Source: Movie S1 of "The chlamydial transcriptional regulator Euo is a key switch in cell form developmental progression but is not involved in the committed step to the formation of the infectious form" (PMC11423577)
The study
The authors use a theophylline (Tph)-controlled riboswitch to make Chlamydia trachomatis L2 express extra Euo, a DNA-binding protein, inside Cos-7 cells. They test how this affects the cycle between the replicating form (reticulate body, RB) and the infectious form (elementary body, EB), and what happens when Tph is removed.

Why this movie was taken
It is one of two live movies of strain L2-E-Euo-BmEc, induced with 0.5 mM Tph at infection. Green is Clover from the euo promoter (reports RBs); red is mKate2 from the hctB promoter (reports EBs). Euo-FLAG itself is not fluorescent here. Single panel, widefield, 20x objective; methods give one image every 30 min. The printed clock is hours post infection (hpi), ending at 81; the start time is not readable. No scale bar is visible. Both movies carry the same caption; this one is probably Tph kept on and the other Tph washed out at 24 hpi, but that is unsure.

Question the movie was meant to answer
How do the two promoter signals and the inclusions change over time, and do any new infections appear nearby?

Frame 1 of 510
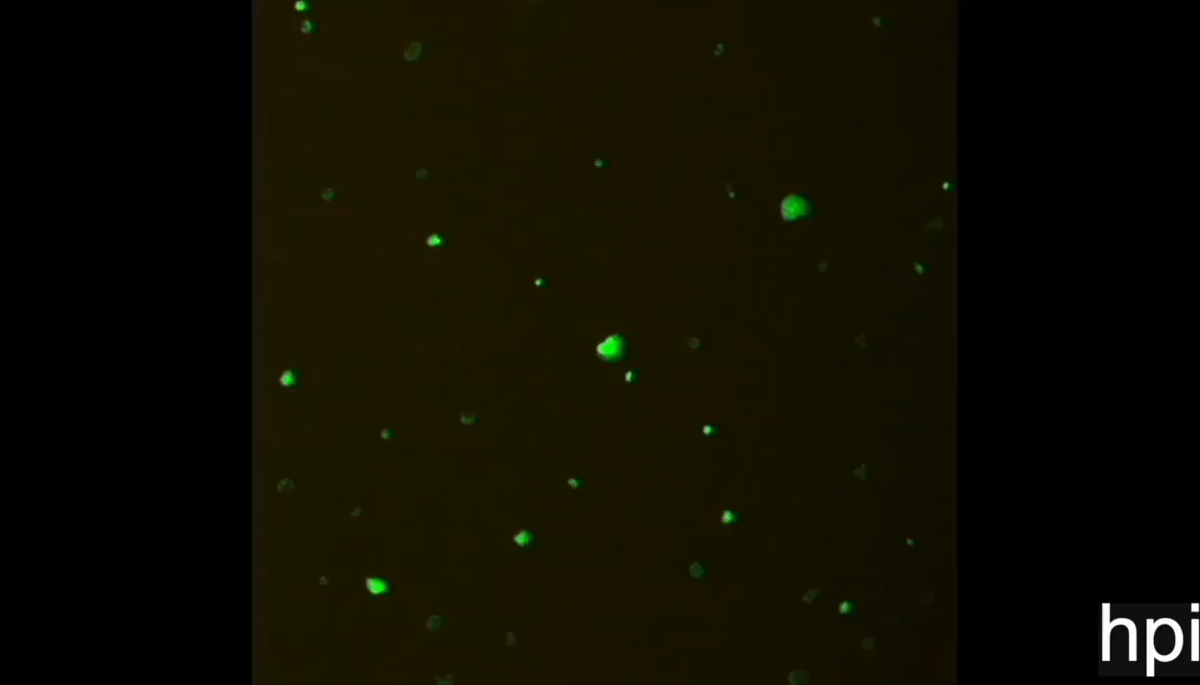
Chlamydia trachomatis is growing inside Cos-7 cells, each infection confined to a membrane-bound vacuole, the inclusion. The host cells are unlabelled, so only bacterial reporter signal shows the infections. Normally an EB enters a cell and becomes an RB. RBs divide, and some of their progeny later mature into EBs, which leave to infect other cells. Euo is a DNA-binding protein known from other work to be made early and to repress late genes, including hctB, whose histone-like product helps compact the EB chromosome. Theophylline opens the riboswitch so that the bacteria make extra Euo, testing whether sustained Euo holds them as RBs and blocks infectious progeny.

At this stage the euo promoter is active in scattered, well-separated inclusions, so RB-type expression is under way. The inclusions range from small points to a few much larger, brighter bodies, probably because they differ in entry time, founding number or growth. Many fainter bodies may be weakly expressing inclusions or autofluorescent host material. No inclusion shows clear hctB-driven mKate2; the pale edges on one side of several probably reflect channel offset or background rather than EBs. This could be simply an early stage, before EBs normally form, so it does not yet show an Euo block.

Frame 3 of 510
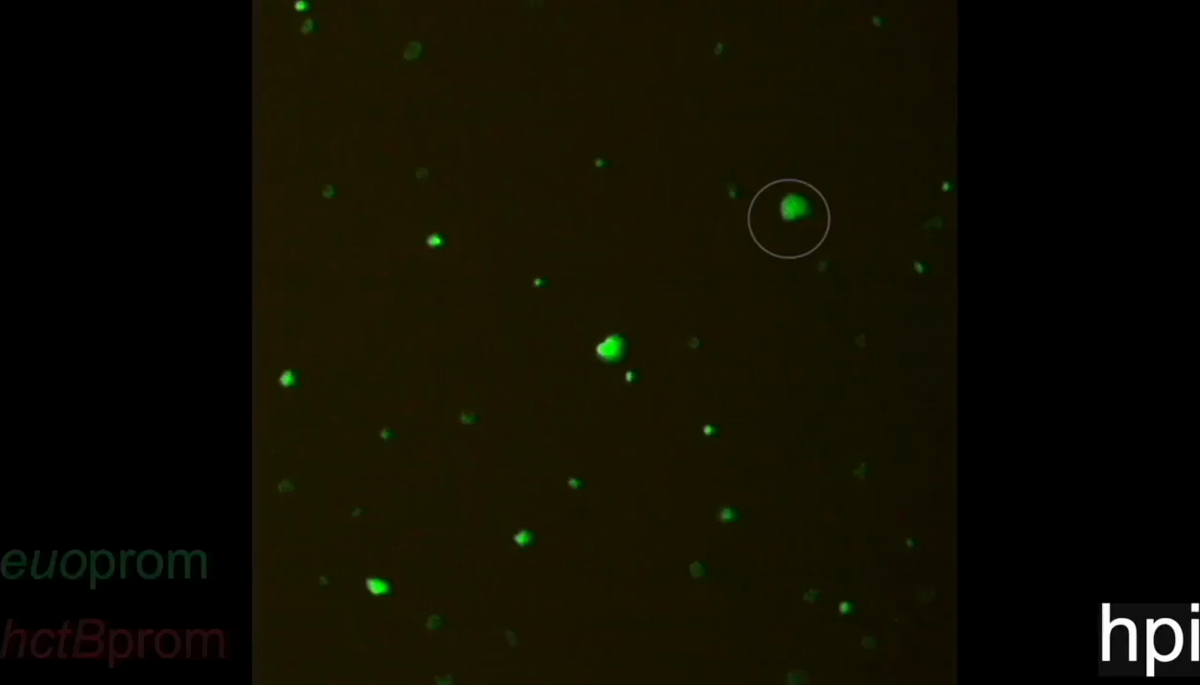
One small infection is already losing Clover while the rest stay in the same state. In the lower right half, a compact bright inclusion swells slightly and its peak Clover falls by nearly half within one imaging interval. Shutting off the euo promoter could not do this, because Clover already made should persist for hours, so the bacteria or their host cell have probably begun to lose integrity; a local focus shift is possible.

The other inclusions keep their places and euo-promoter Clover, and no new infection appears. These frames probably span well under an hour, since the movie has many more frames than 30-minute imaging to 81 hpi would need, so little growth should be visible.

HctB-driven mKate2 remains unconvincing in every inclusion; the pale edges shift with the bright Clover bodies and do not indicate EBs forming. The large inclusion the authors have now circled is well separated from other bright ones, so it is probably one to follow for later mKate2 expression, growth, lysis or new infections in neighbouring host cells.

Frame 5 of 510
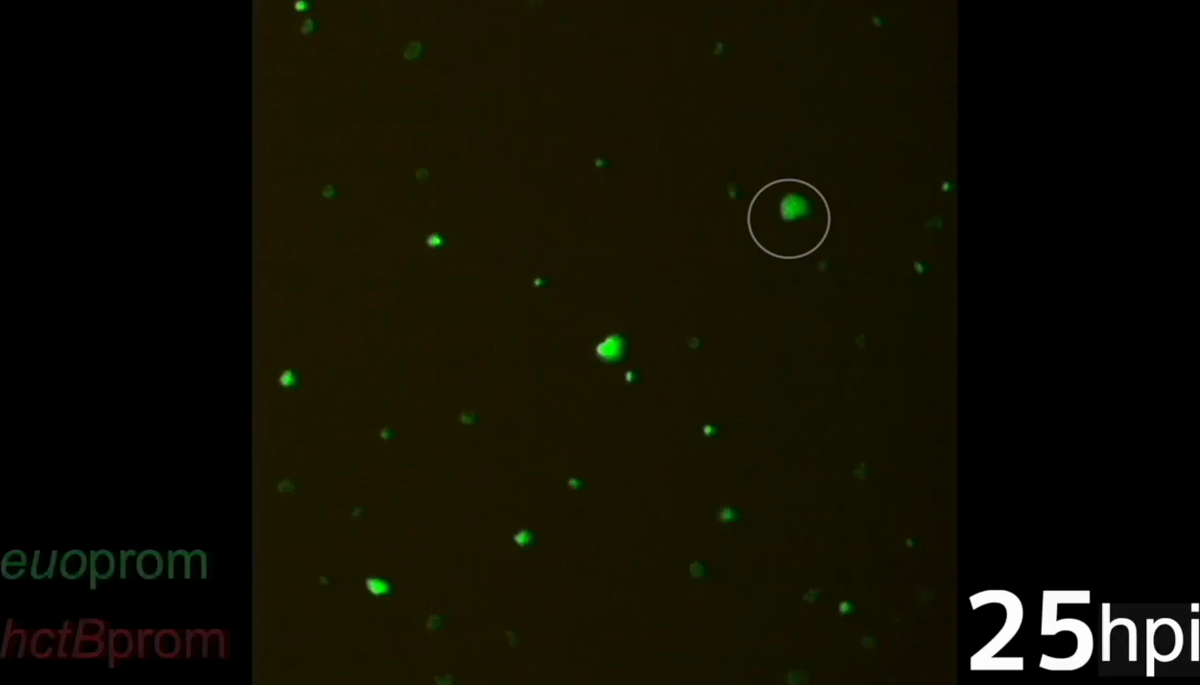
The infections have not visibly changed: the same inclusions keep their size and euo-promoter Clover, hctB-driven mKate2 is still not convincing, and no new infection appears. With 56 hours left to 81 hpi and an image every 30 minutes, each image would fill four or five movie frames, so these may all be the same time point.

The clock now reads 25 hpi, which tightens my first note: this is mid-cycle, not simply early. In untreated L2, RBs have usually divided many times by now and the first are maturing into EBs, with hctB among the last genes switched on. Missing mKate2 therefore fits extra Euo repressing hctB, but mKate2 also needs time to accumulate and mature, so normal timing could explain it too. If theophylline was washed out at 24 hpi, one hour would probably be too short to show release. The next several hours should be more telling.

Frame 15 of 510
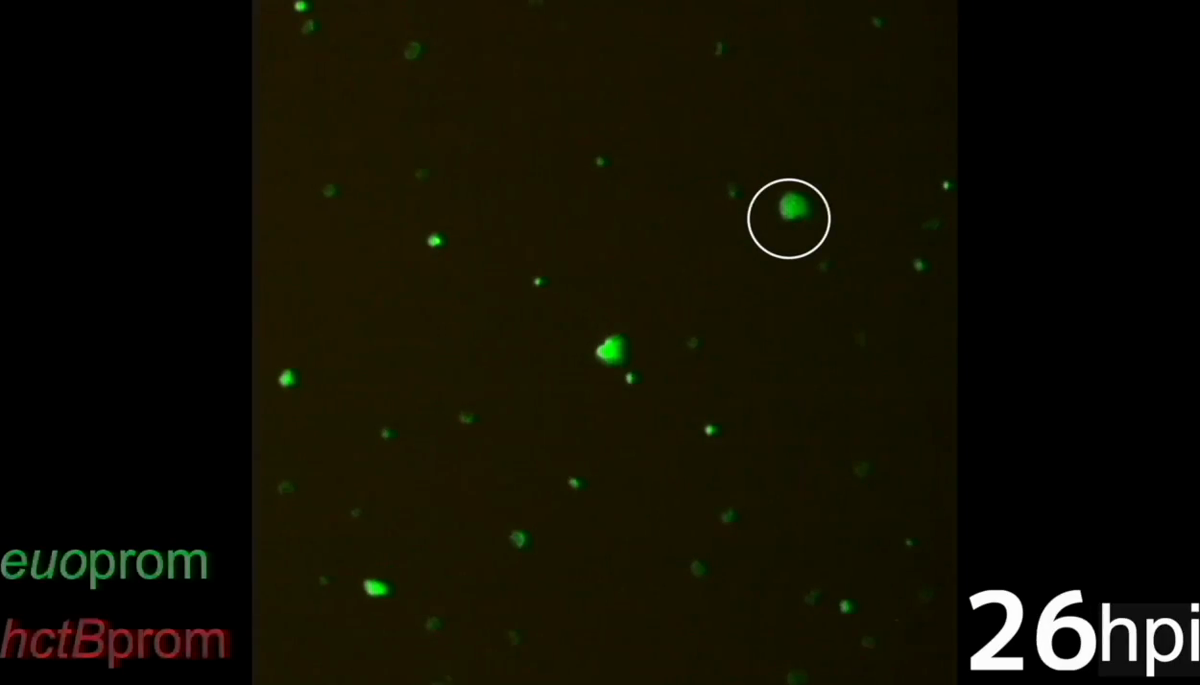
Most infections continue in RB-type expression and are growing by 26 hpi. The outlines of the circled, central and elongated lower-left inclusions are about 15-25% larger than at the start of 25 hpi, and their Clover rises with them. RBs of this strain have been measured to double in a little over two hours (PMC7567582), so some increase in an hour is expected if extra Euo has not stopped division.

Two smaller inclusions in the lower half break the pattern. The one that was already dimming loses much of its remaining Clover and stays dim; the other fades abruptly at the end, leaving a weak, roughly ring-shaped body. Shutting off the euo promoter could hardly do this, because Clover already made should persist for hours. More likely the bacteria or their host cell lost integrity and protein leaked out, or the host cell shifted out of focus. Neighbours stay bright, so general bleaching or whole-field defocus is unlikely. Whether the second fading lasts is not yet known.

Neither inclusion gained convincing hctB-driven mKate2, so the dimming does not show RBs maturing into EBs. No new infection appears nearby, and one could not be visible this soon anyway.

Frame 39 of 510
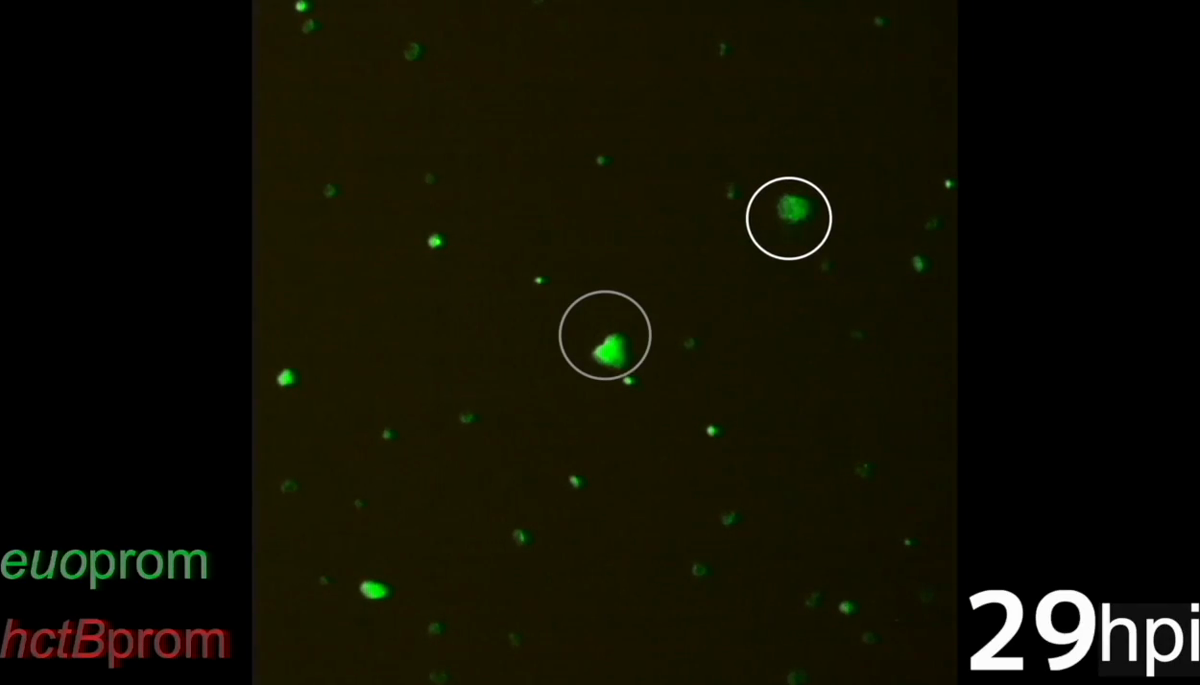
The large circled inclusion is breaking down. It keeps strong, slightly rising Clover until 28 hpi, then within about one imaging interval becomes dimmer and grainier, while keeping roughly its size and place. As with the earlier dimmings, this is too fast for euo promoter shut-off alone. Probably the inclusion or host cell ruptured: because Clover sits inside the bacteria, its loss suggests that some bacteria lysed or escaped, and the grains may be those left behind. A local focus shift is possible, but the authors marked this inclusion beforehand, and neighbours remain bright.

This is early for L2, which in other work usually lyses its host nearer 48 hpi. No convincing mKate2 preceded the breakdown, so it may have released few or no EBs; whether nearby cells become infected later will test that.

The two earlier dimmed inclusions have not recovered, so some faint bodies I first called weakly expressing may be remnants. The central inclusion, now also circled, is instead growing: its outline is about 15% larger than at 26 hpi and its Clover about a third higher, so RB multiplication continues there.

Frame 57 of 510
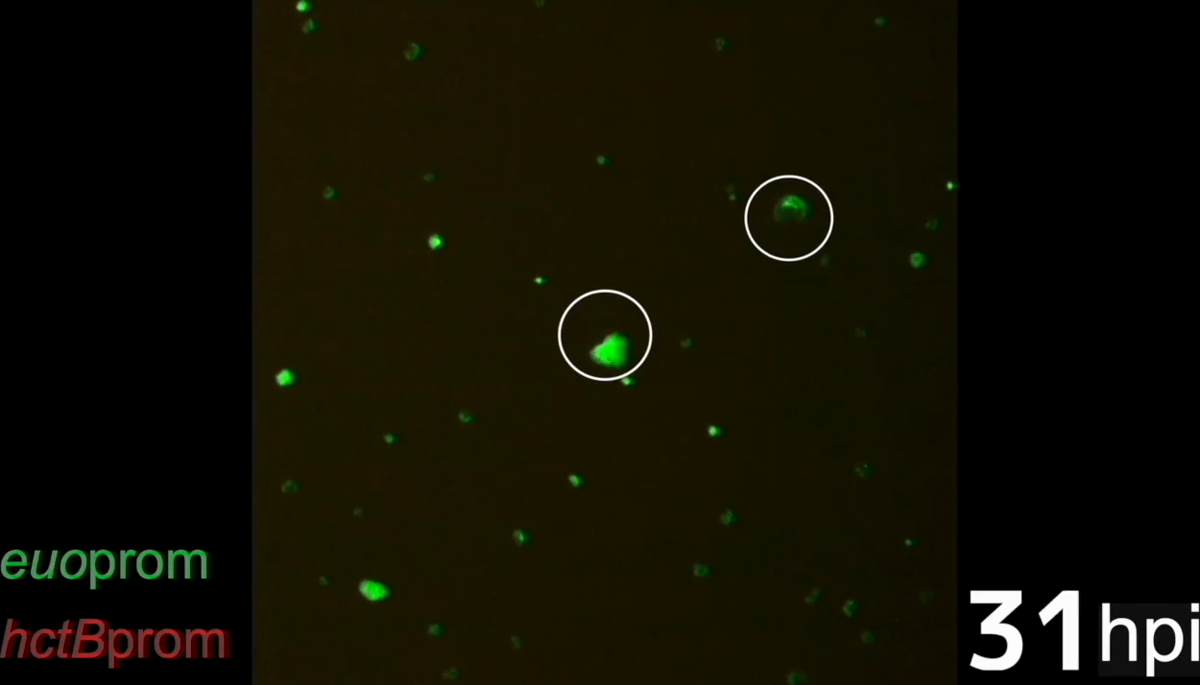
The ruptured circled inclusion keeps emptying. Its grainy Clover thins mostly during 29 hpi, then more slowly, and by 31 hpi only a crescent remains along one side with a faint outline opposite. This two-step loss fits a rupture that first spilled bacteria or their protein, followed by slower loss of the rest. The crescent is probably bacteria still attached to the inclusion membrane, where RBs are known to dock, or caught in host debris. The change of shape without recovery over two hours makes a passing focus shift less likely.

A small inclusion in the lower right also loses most of its Clover within about one imaging interval and stays dim. Abrupt loss therefore recurs in separate infections, though whether Euo, imaging stress or ordinary host death causes it cannot be told here.

Intact infections continue to grow: the central circled inclusion enlarges by about a tenth, the lower-left one by about a fifth, and the small right-margin infection also becomes larger and brighter. Their RBs are therefore still multiplying. HctB-driven mKate2 is still unconvincing at 31 hpi, and no new infection has appeared beside the rupture, where only a few hours have passed.

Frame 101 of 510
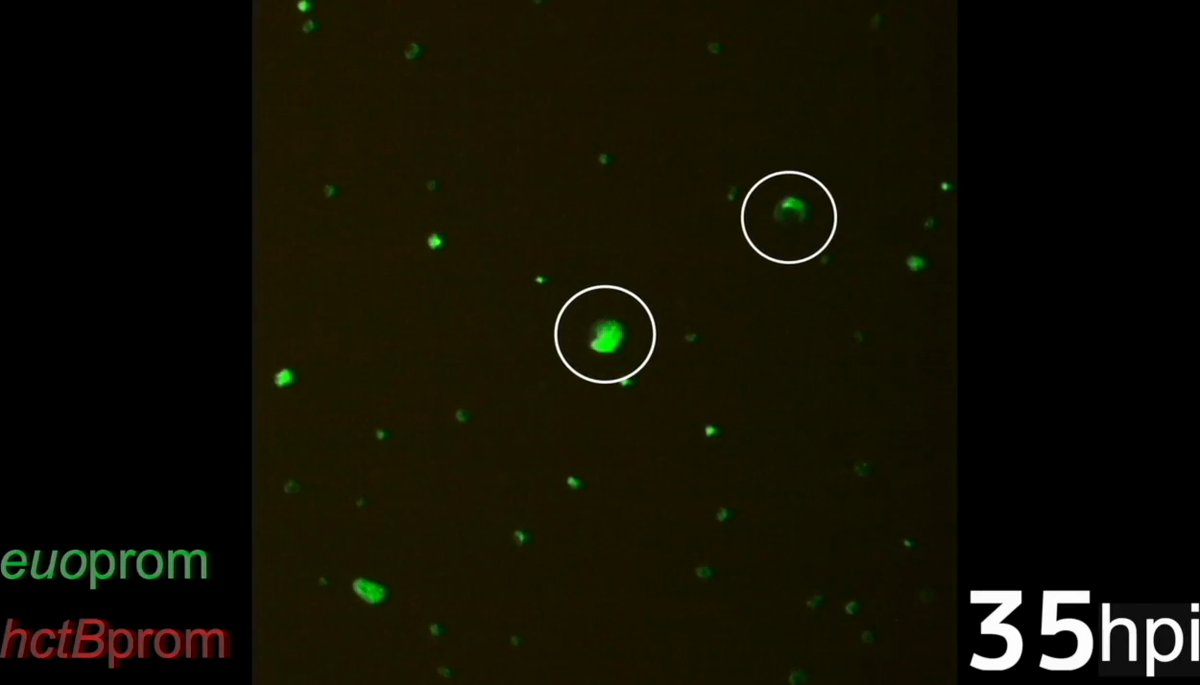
The central circled inclusion appears to begin breaking down at 35 hpi. It keeps growing until then, with an irregular, evenly bright shape, but within about one imaging interval it shifts, rounds up and dims along one side, while dense Clover remains on the other. Bacteria or their protein have probably begun to leave, as in the first rupture; the host cell rounding or turning could also explain it, so the next hours must show whether the loss continues. Its outline had nearly doubled since 25 hpi, so strain from growth could have contributed.

In the first ruptured inclusion, emptying has largely stopped: its crescent persists from 31 to 35 hpi. The remaining bacteria therefore seem held there and still retain Clover, though stable Clover does not prove them alive.

The lower-left inclusion enlarges by about a third over these four hours, and the right-margin and left-margin infections more modestly, so RB multiplication continues. None shows convincing mKate2. Untreated L2 normally has many EBs by now, so delayed maturation is a weaker explanation and continued hctB repression a stronger one, consistent with theophylline kept on. No new infection appears.

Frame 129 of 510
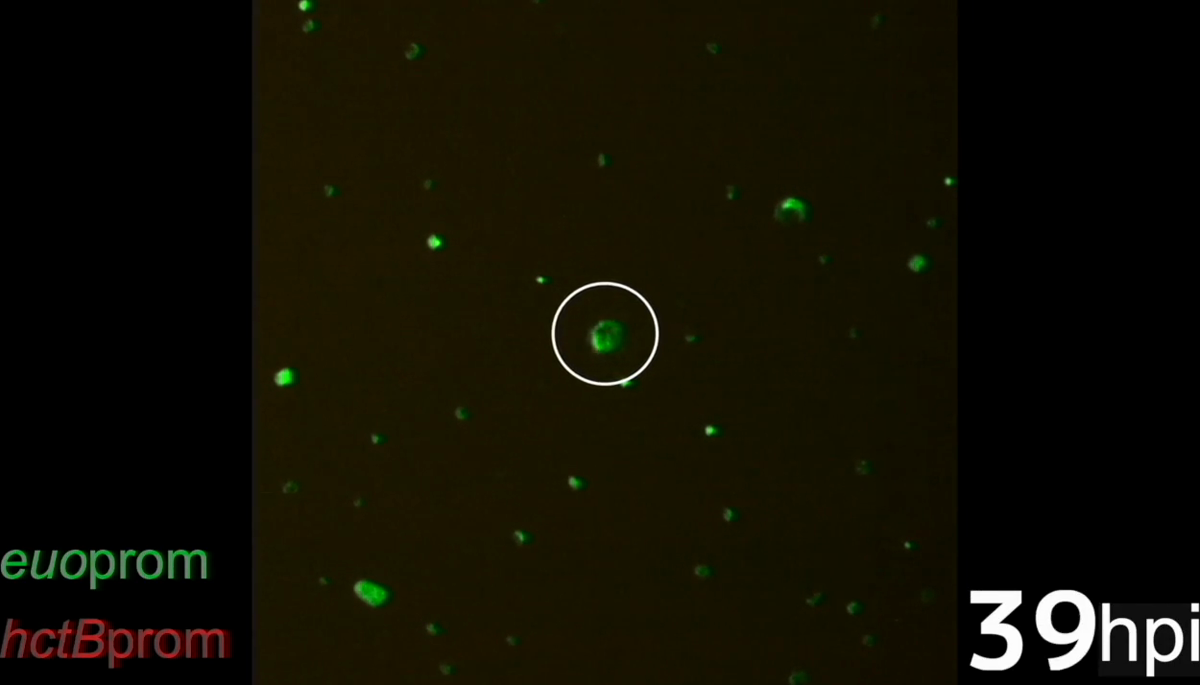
The central inclusion has clearly broken down, so the loss suspected at 35 hpi was real and not just the host cell turning. Its Clover thins mostly between 35 and 37 hpi, then more slowly, leaving a patchy ring around a darker centre by 39 hpi. The inclusion keeps roughly its outline, and no bright piece separates from it, which argues for rupture over extrusion, the other known exit route, in which part of an inclusion pinches off. Loosely held bacteria or their protein probably escaped from the middle, while those at the rim stayed attached to the membrane or debris, as in the first rupture, whose crescent still persists.

Again, no convincing hctB-driven mKate2 preceded the loss, so any bacteria released were probably mostly RBs, which are known to be poorly infectious. No new infection appears near either site. About eleven hours after the first rupture, though, a new inclusion might still be too faint to detect. Other inclusions keep their Clover without clear growth.

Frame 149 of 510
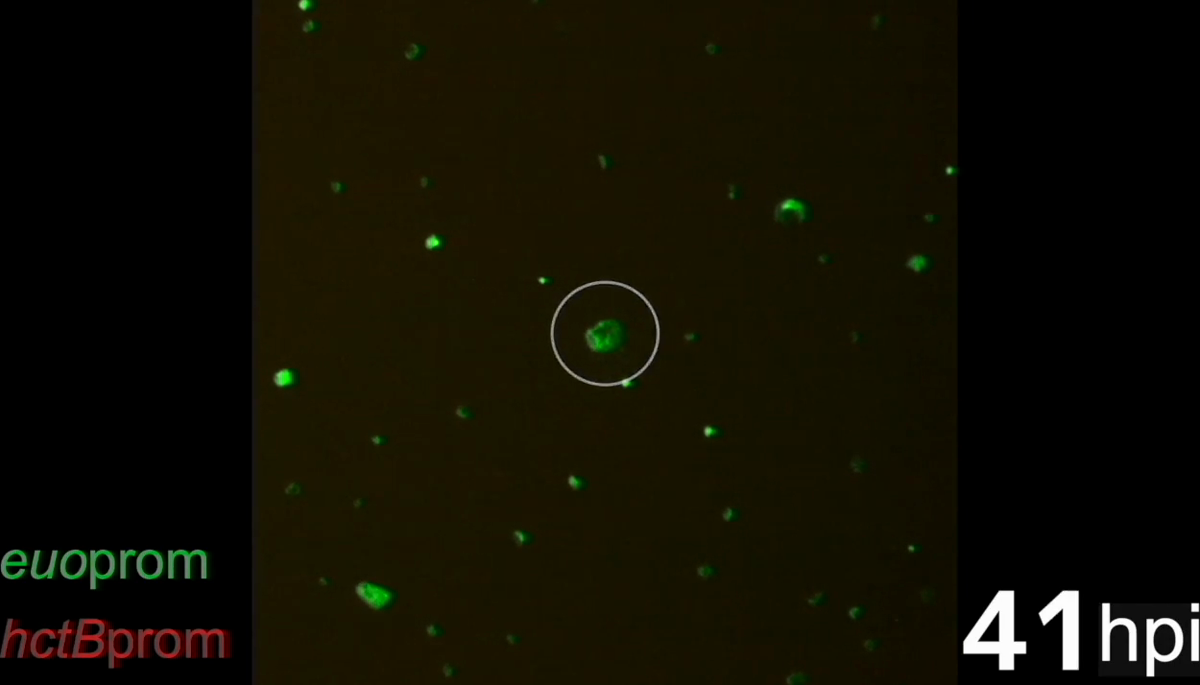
The central ruptured inclusion has reached the same holding state as the first one: its rapid emptying is over, and the remaining bacteria keep their Clover from 39 to 41 hpi. They spread within the remnant, so the patchy ring loses its clear dark centre and becomes an uneven, grainy body, while its outline widens by about a tenth and its Clover recovers by about a fifth. These bacteria are probably loosely held and settling in a collapsed inclusion or host debris, rather than all anchored at the rim as I suggested. Regrowth is possible but less likely, because most of the gain comes within about an hour and then levels off, although the bacteria could still be dividing.

The large elongated inclusion at lower left stays bright, but its Clover looks less even, with a darker patch inside by 41 hpi. This could be early loss of bacteria or only rearrangement, since its outline is nearly unchanged. A few small bodies drift independently of their neighbours, probably carried by moving host cells or loose debris.

HctB-driven mKate2 remains unconvincing, still consistent with continued repression. No new infection appears near either rupture; about thirteen hours after the first, that absence is suggestive but not conclusive.

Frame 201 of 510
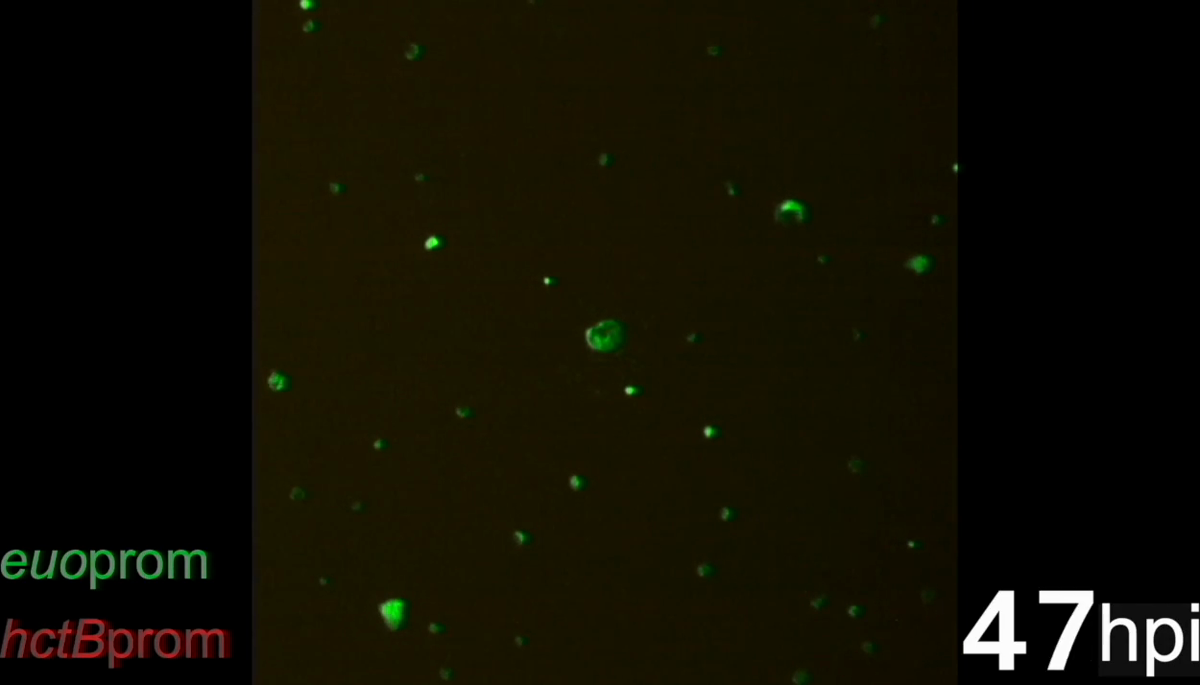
A third large infection breaks down. The bright inclusion near the left margin holds its Clover through 43 hpi, dims along part of its body by 44 hpi, and by 45 hpi is a dim, grainy remnant that then changes little. This repeats the sequence of fast emptying followed by holding, so rupture of the inclusion or host cell remains the likely cause, again without convincing hctB-driven mKate2 beforehand.

The elongated lower-left inclusion stays bright while it drifts, then shifts faster and becomes a compact wedge by 47 hpi. Its darker patch is no longer distinct, so internal rearrangement now fits better than the early loss I considered. The host cell is probably contracting or turning; the central inclusion rounded similarly as its breakdown began, but no loss is clear here.

Both earlier remnants persist. No new infection appears near the first rupture after about nineteen hours, when successful reinfection should often show euo-promoter activity, strengthening the case for few or no infectious EBs released.

